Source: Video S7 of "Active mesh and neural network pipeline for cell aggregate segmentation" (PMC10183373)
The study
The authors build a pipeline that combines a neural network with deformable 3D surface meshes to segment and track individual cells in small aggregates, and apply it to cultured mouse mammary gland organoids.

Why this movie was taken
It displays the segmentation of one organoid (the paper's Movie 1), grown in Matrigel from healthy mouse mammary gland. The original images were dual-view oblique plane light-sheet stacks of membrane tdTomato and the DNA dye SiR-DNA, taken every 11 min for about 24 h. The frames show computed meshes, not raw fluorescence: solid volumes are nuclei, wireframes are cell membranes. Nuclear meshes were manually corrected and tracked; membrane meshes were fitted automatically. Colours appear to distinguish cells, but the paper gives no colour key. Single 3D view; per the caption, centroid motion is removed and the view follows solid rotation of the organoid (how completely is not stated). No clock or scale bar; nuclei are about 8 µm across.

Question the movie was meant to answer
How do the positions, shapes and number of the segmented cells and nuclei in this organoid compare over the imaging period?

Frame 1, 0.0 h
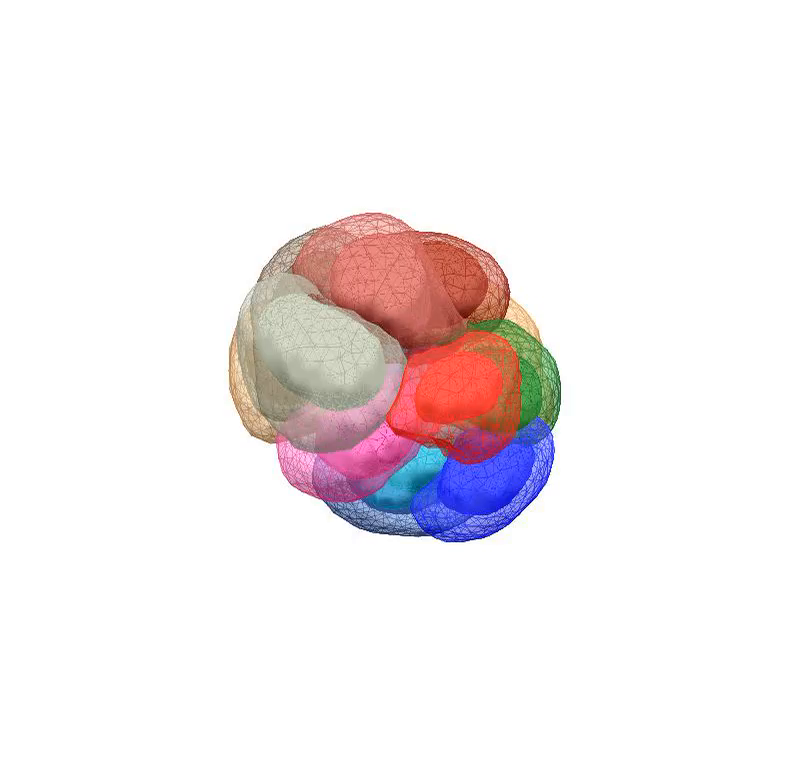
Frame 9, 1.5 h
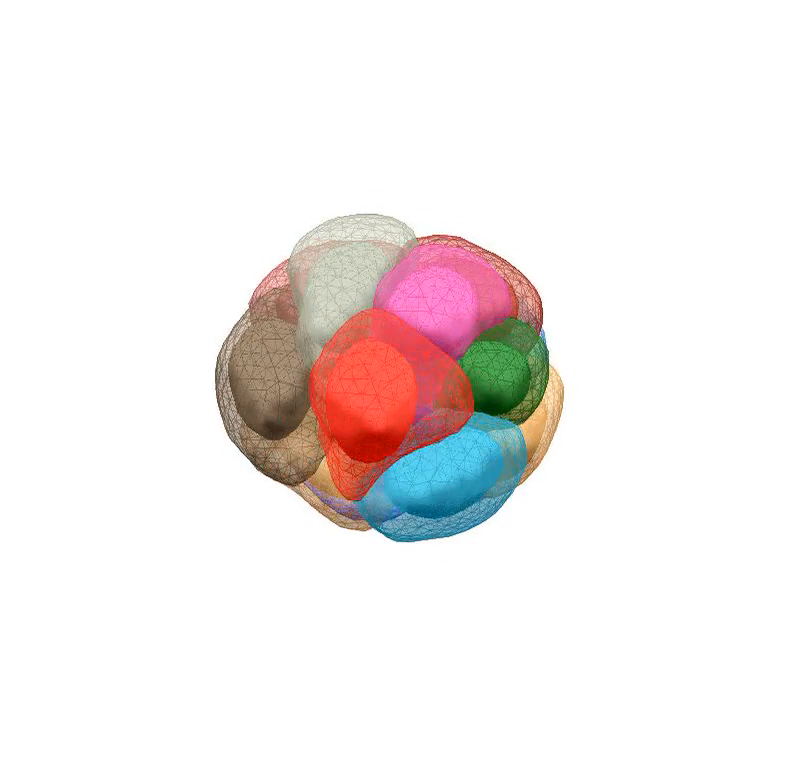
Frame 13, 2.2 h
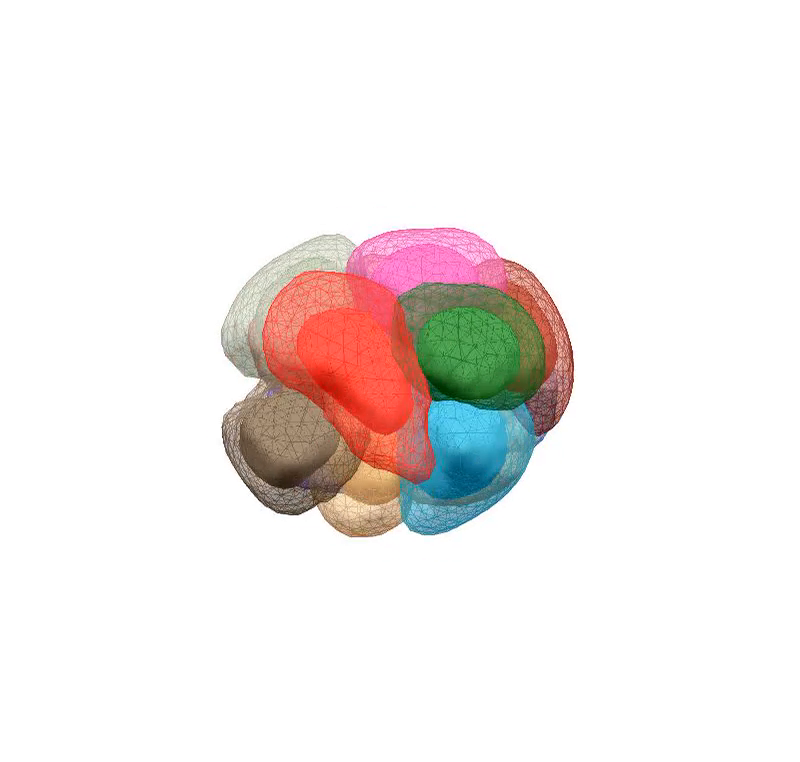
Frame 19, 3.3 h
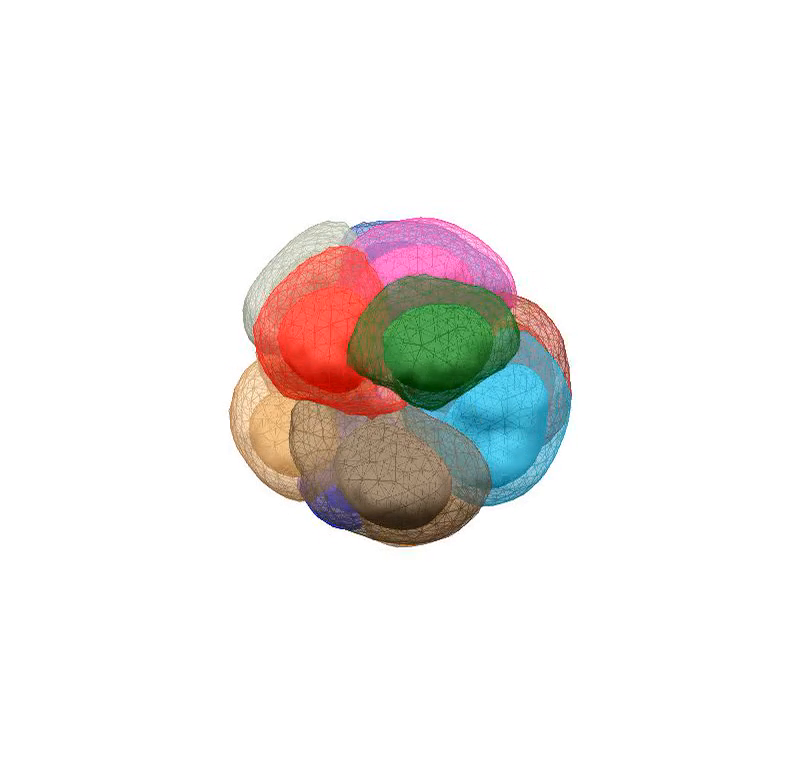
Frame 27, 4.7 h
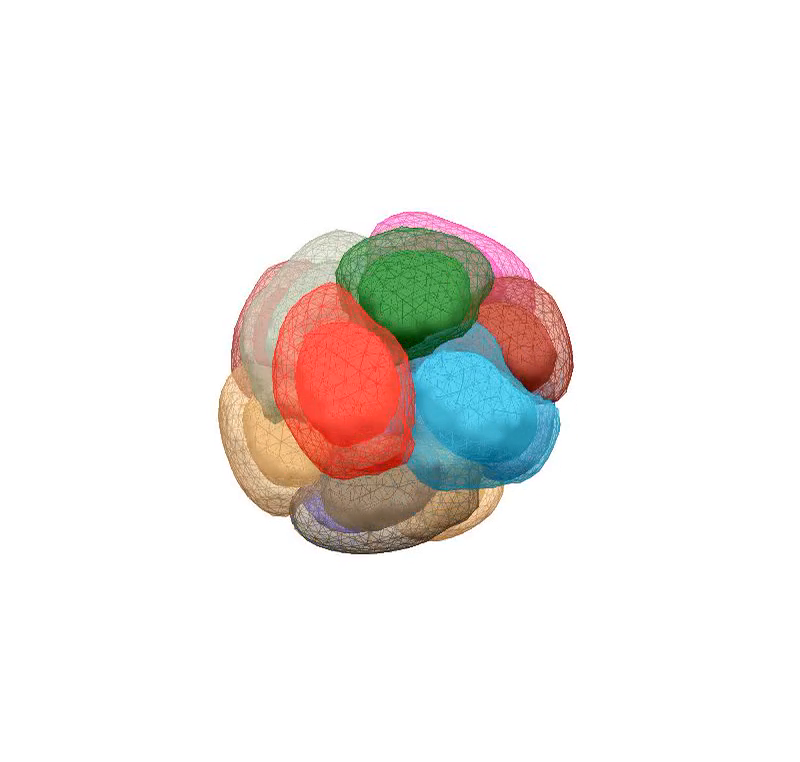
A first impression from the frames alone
Nuclei appear to enlarge over the day without any division, suggesting cell-cycle progression with a block before mitosis. Seen: near-facing nuclei in the later frames (for example lower cell at 18.4-19.1 h, central cell at 21.8-24.0 h) look clearly larger than comparably placed nuclei in the first few hours, and outline area grows about 15-20% according to the notes, while the same thirteen cells persist. Established: nuclei grow through S and G2, and far-red Hoechst-type DNA dyes can cause DNA damage signalling and G2 arrest under some conditions; light exposure can also delay mitosis. Inference: the absence of division may be partly imposed by labelling or imaging instead of being the normal state of this organoid. Viewing depth, flattening and mesh fitting are alternatives.

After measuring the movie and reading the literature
Cell cluster swells slightly; mitotic block not shown
One 13-cell mammary organoid gets about 16-19% bigger in outline over a day without dividing, but its nuclei enlarge only uncertainly and mainly early on, and because at least 3 of the 6 organoids filmed in the same dye clearly divide, a general mitotic block is not shown.

The tests that would decide this claim (tracked nuclear volume, DNA content, a cycle marker, undyed or low-light sister organoids) cannot be run on rendered meshes. What follows is what projections can tell.

The organoid as drawn gets bigger: outline area rises 19% in S7 and 16% in S1, the same organoid from other views. The authors' count stays at 13; I did not recount it.

The nuclear claim is uncertain. Several raw results favour it. Median projected area in S1 rises from 8,313 px in the first 4 h to 9,563 px at 4-8 h, and raw correlations with time are positive in both renderings. In S7 the late-to-early ratio is 1.63 (1.15-2.76), though from 4 and 6 bouts. Stricter comparisons weaken it. In the better-sampled S1 the ratio is 1.14 (0.96-1.36), and late over 4-12 h is about 1. Accounting for cell colour and position, change is 2-8% in S1 and -2 to +14% in S7, every interval including zero and also about 20% growth. Late exceeds early in 4 of 7 colours in S1 and 3 of 3 in S7. The named cyan nucleus did become larger than in the early hours, but was already that large at 9 h. So any growth is mainly early; the reader's growth through the day is not confirmed.

Movie 4 also has a flat count. Its nuclei give x1.18 (1.04-1.37) while its outline grows only 4-5%. That counts for nuclear enlargement without division, and against nuclear and outline growth being one process. It is one control organoid.

A uniform block does not fit: 3 of 6 organoids clearly divide (Movie 2, 16 to 32 cells; Movie 3, 13 to about 22-24; Movie 5, 21 to about 40), one gains about 2 and two stay flat. The text describes this variation. Movie 3 waits 8 h before dividing.

A partial dye effect remains possible and is not new. The medium held 3 uM SiR-DNA; 0.25-1 uM already delays G2 in two human lines. Nothing here shows G2.

Best reading, about 60%: ordinary variation in proliferation, already plotted by the authors, with modest envelope enlargement of unknown cause (cell growth, gaps, lumen or mesh fitting) and uncertain early nuclear growth. Only that envelope growth, in one organoid, is left as new. Figures 2, 5, 6 and 7 were viewed; the pipeline-quality figures were not.

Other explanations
1) Partial dye- or light-induced G2 delay in some cells or organoids: about 15%. Needed tests (undyed organoids, lower light, DNA content, G2 marker) cannot be run. For: 3 uM SiR-DNA; 0.25-1 uM delays G2 in RPE1 and U2OS with mitotic entry down by >40% at 1 uM; Movie 4 nuclei enlarge without division. Against a uniform block: 3 of 6 organoids divide clearly under the stated same protocol. A partial, uneven effect is not excluded.
2) Ordinary interphase growth in a cycle with a long pause: about 13%. For: outline growth; early nuclear rise; Movie 3 stays at 13 for 8 h and then divides. Against: no continuing nuclear rise after 4-8 h in Movie 1.
3) Segmentation or signal drift (looser meshes, dye signal changing): about 7%. For: authors report changed late image quality in Movie 2; Movie 1 membrane meshes were not corrected; an early rise in nuclear area also appears in Movie 4. Against: Movie 4 outline, same pipeline, changes only 4-5%.
4) Lumen or gap enlargement: about 5%; not separable in these renderings.

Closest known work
Nearest for the mechanism: PMC5962532 (opened, passages): SiR-Hoechst below 1 uM delays G2 and lowers mitotic entry in human RPE1 and U2OS; same dye, but monolayers with markers and no-dye controls. Nearest for the data: PMC10183373 (opened, passages; source): already plots 13 constant cells and varied proliferation; no nuclear-size time course found. What is left as new is only the outline growth of one non-dividing organoid, of unknown cause. PMC10509460 (opened, keyword passages): SiR-DNA bridges and gamma-H2AX in human lines, light-dependent per abstract; concerns segregation, not block. PMC13588007 (opened, keyword passages): nuclear volume linked to cell-cycle stage in cancer spheroids, but volumes fall as clusters form. PMC7373425 (abstract opening only): tracking in mammary acini.

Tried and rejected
First colour segmentation lost the shaded bottoms of nuclei; replaced by a shade atlas. Raw time correlations (S1 rho 0.20, S7 rho 0.34) not used alone because frames and cells repeat; bout bootstrap and colour-plus-radius model used instead. S7 bout ratios rest on 1-4 early bouts and are reported but weighted less than S1. Nuclear area in Movies 2 and 3 not measured: daughters change colour and size. Uniform mitotic block rejected from Fig 7B (3 of 6 clearly divide).

